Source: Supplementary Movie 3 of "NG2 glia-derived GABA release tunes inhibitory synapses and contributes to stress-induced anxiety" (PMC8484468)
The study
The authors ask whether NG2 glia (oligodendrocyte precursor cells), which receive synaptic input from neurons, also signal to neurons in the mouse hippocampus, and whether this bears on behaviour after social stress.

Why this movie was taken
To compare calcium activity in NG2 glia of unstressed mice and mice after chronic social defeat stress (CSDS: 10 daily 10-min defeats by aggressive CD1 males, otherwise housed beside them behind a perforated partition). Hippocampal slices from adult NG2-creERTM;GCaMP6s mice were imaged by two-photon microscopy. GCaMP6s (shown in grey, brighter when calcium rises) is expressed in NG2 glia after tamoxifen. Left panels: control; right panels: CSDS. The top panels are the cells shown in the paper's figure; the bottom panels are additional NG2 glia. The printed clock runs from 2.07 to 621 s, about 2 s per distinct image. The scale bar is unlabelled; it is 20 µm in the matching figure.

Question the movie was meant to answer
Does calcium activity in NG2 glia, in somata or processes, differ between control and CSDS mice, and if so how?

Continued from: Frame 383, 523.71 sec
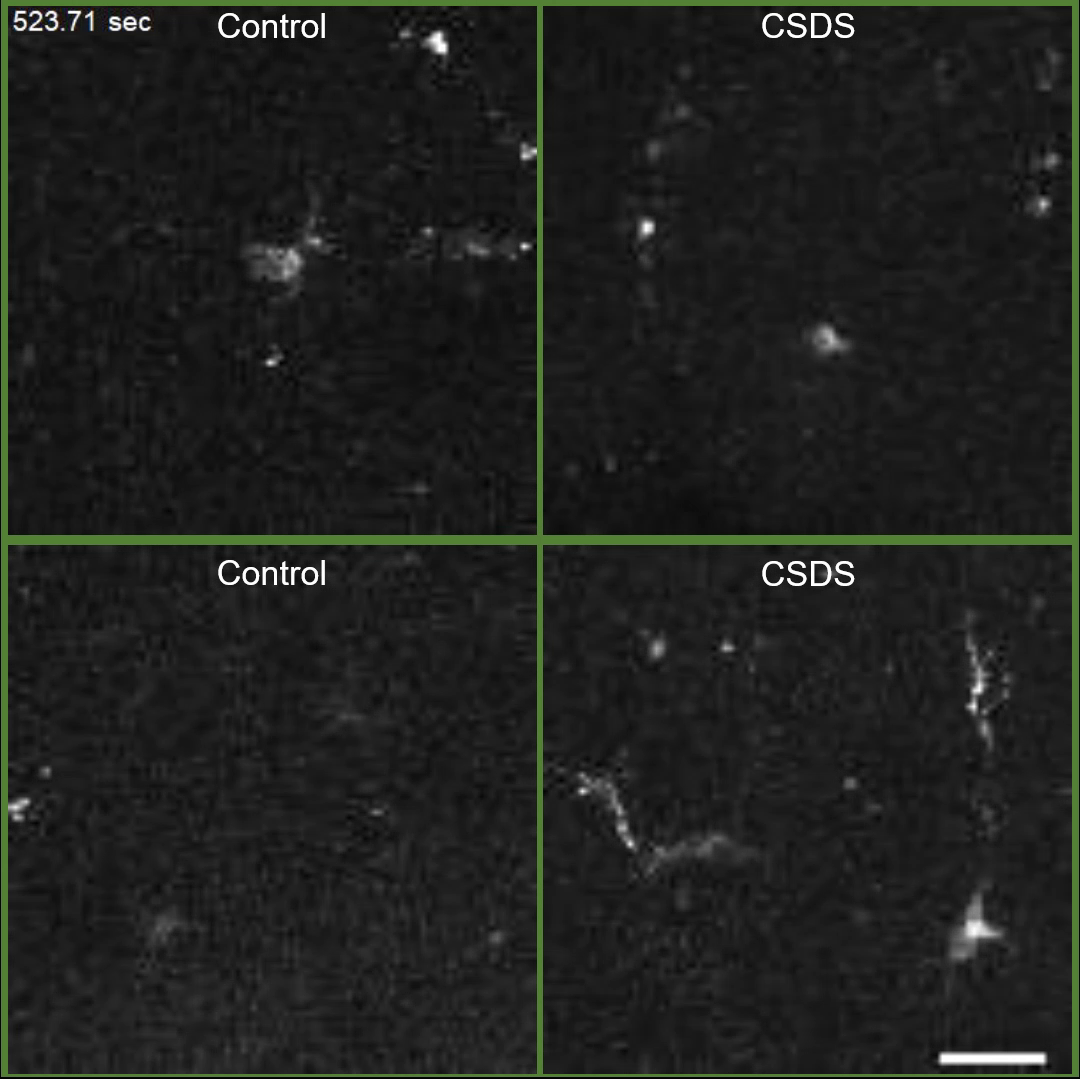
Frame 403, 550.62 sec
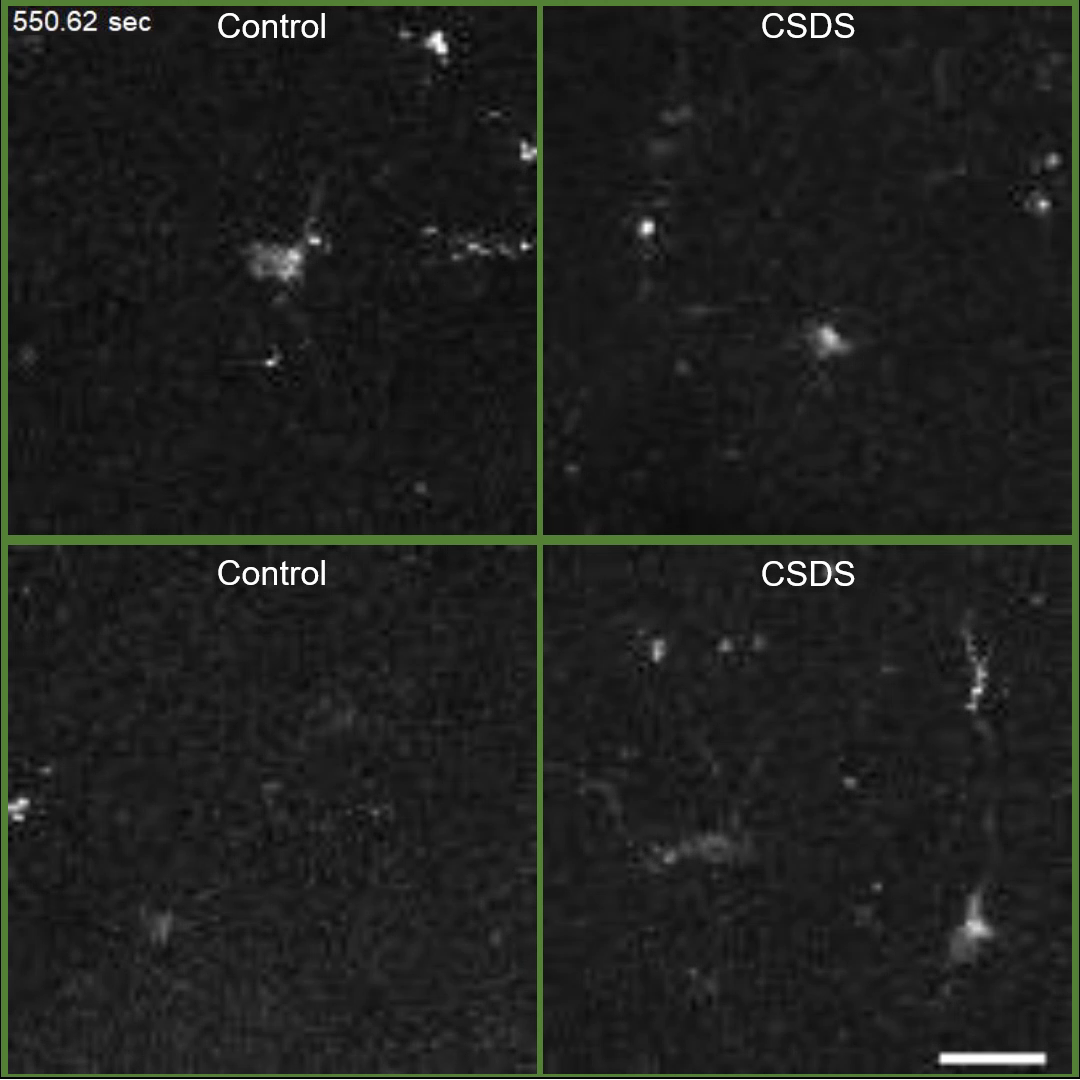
The lower left CSDS cell sustains calcium along its lateral process for nearly 30 s before clearing it. By 527.9 s the rise has filled both ends, reaching the soma's margin and running outward along a thin terminal process to the edge of the field. The branch stays lit past 544 s, is thinner and patchier at 546 s, and is a faint outline by 550.6 s. This cell's earlier fork cleared in about 6 s, so entry or store release probably continued here. Its soma brightens modestly around 540 s, late in the event, through weak spread or its own small response.

The lower right cell's trunk loses its soma-side end and lateral twigs, while the distal part remains lit about 165 s after onset, though starting to weaken, again pointing to a distal source. The link to the soma stays dark and the soma settles to a low level, without a surge.

The upper CSDS cell stays quiet until faint processes appear beside and below its soma at 546–551 s. The upper control cell extends a weak signal along an oblique process near 530–532 s, soon fading. In the lower control field a short process about 9 µm long lights near the upper soma from 549 s, so control arbors still produce small local events.

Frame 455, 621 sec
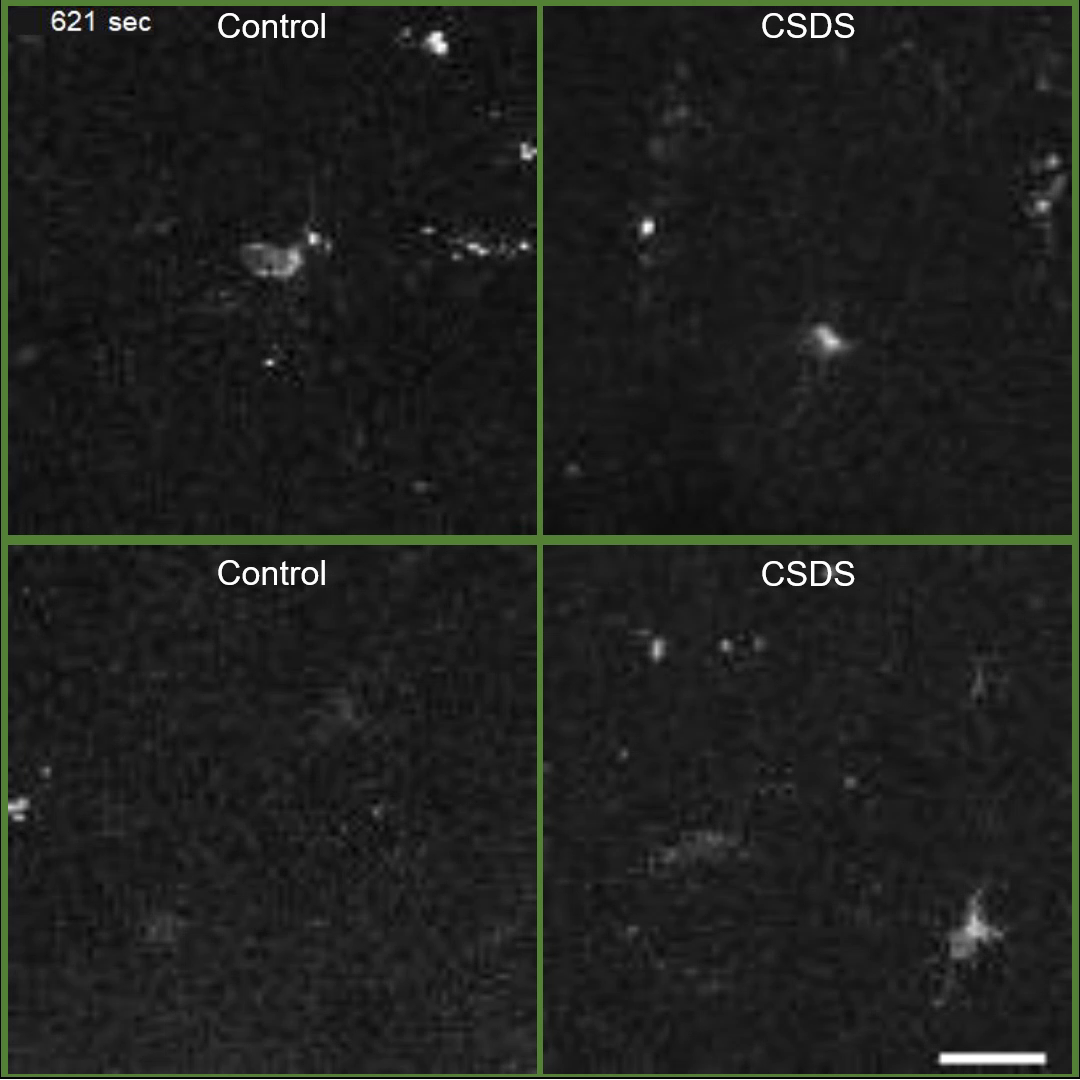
The lower right CSDS cell finally lets calcium in its distal branch fall, but not in one smooth decline. The distal trunk weakens from about 563 s, has lost half its rise by about 571 s, nearly 190 s after onset, and is faint by 586 s. At 598 s the stretch nearer the soma and a side twig relight abruptly, then everything fades to a trace by 621 s. This rebound supports repeated entry or store release, rather than failed clearance. The soma stays visible throughout, arguing against focus loss.

The lower left cell shows only a spot cluster below its soma at 600–609 s. The upper CSDS soma rises by about a quarter between about 582 and 606 s, while its processes add short segments: one lateral at 580–584 s, a spot below the soma at 590–598 s, and the far end of its earlier curved branch at 582–606 s. The upper control cell lights short processes beside and below its soma at 609–619 s, and the lower field adds a short streak at 598 s.

Across the recording, control cells do signal, in somata and processes, but CSDS processes show larger, brighter and more often branch-wide transients, while somatic rises occur in both groups. That suggests stress enhances local process signalling, though so few cells cannot establish it, and the movie does not identify the trigger.

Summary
NG2 glia handle calcium in semi-independent compartments. Entry or store release raises it in a branch, pumps and stores clear it, and the soma often takes no part. At 2 s most arbors were dark. From about 39 s the upper CSDS cell fired branches in turn, while all three control somata gave single transients between 47 and 76 s. The upper control cell then lit a lateral process about 30 µm long from 135 to 157 s. After a quieter period, the upper CSDS cell lit a forked branch at 329 s, starting near its branch point, then held it lit from about 346 to 393 s.

The lower right CSDS cell lit a distal segment by 385 s and much of the arbor within 6 s. The trunk stayed lit to about 573 s, partly relit at 598 s and was a trace by 621 s. Its soma rose separately, at 449–465 s and 495–520 s. The left cell's fork fired at 461.6 s and cleared in about 6 s, so prolonged signals probably need continued calcium supply.

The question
The movie answers it partly. CSDS processes show larger, brighter and more often branch-wide transients. At one common brightness threshold, 13 process events spanned 20 µm or more in the two CSDS fields and none did in the controls. The frames at 391.23 and 461.61 s show this best. The difference is one of degree: the control process at 135–157 s was as long as many CSDS events but dimmer and broken, and another control process stayed lit for about 27 s from 319 s. Somata do not separate the groups, since both show occasional rises; only one CSDS soma rose very strongly. This fits cortical work in which calcium signals of these cells occur mostly in processes [PMC10709653].

With so few cells, possibly chosen as clear examples, stress cannot be named as the cause. Dimmer indicator or different focus could hide control processes: the lower control somata are dim at rest, and the upper control soma changes outline by 621 s. Quantification across animals is needed.

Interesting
First, events have no fixed direction. The lower right arbor filled from the tip inward (383–387 s), the upper fork began near its branch point (325–329 s), and other branches led from their inner part (upper cell 145–153 s, left cell 517–524 s). Several sites per branch may be able to start a rise. I am fairly sure of the orders, less of their cause. In hippocampal NG2 cells, voltage-gated channels in thin dendrites generate local transients [PMC5052029], whereas in cortical slices spontaneous transients persisted in tetrodotoxin [PMC10709653]. Faster imaging with tetrodotoxin or local glutamate or GABA uncaging would test what starts them here.

Second, one branch held calcium for nearly 190 s, with a partial rebound, while a neighbour's fork cleared in seconds. This could reflect repeated store release or channel entry, perhaps supporting local secretion or process remodelling. I am confident of the duration, not the mechanism. Depleting stores, removing external calcium or blocking synaptic receptors would separate sources.

Third, that cell's soma rose and fell twice while the link was dark and the branch lit, and at 399.5 s its far lobe rose before the link filled. Separate somatic sources are likely, though flow outside the focal plane is possible. Volumetric imaging and uncaging calcium in one compartment would test this, and nuclear calcium imaging whether it reaches gene regulation.

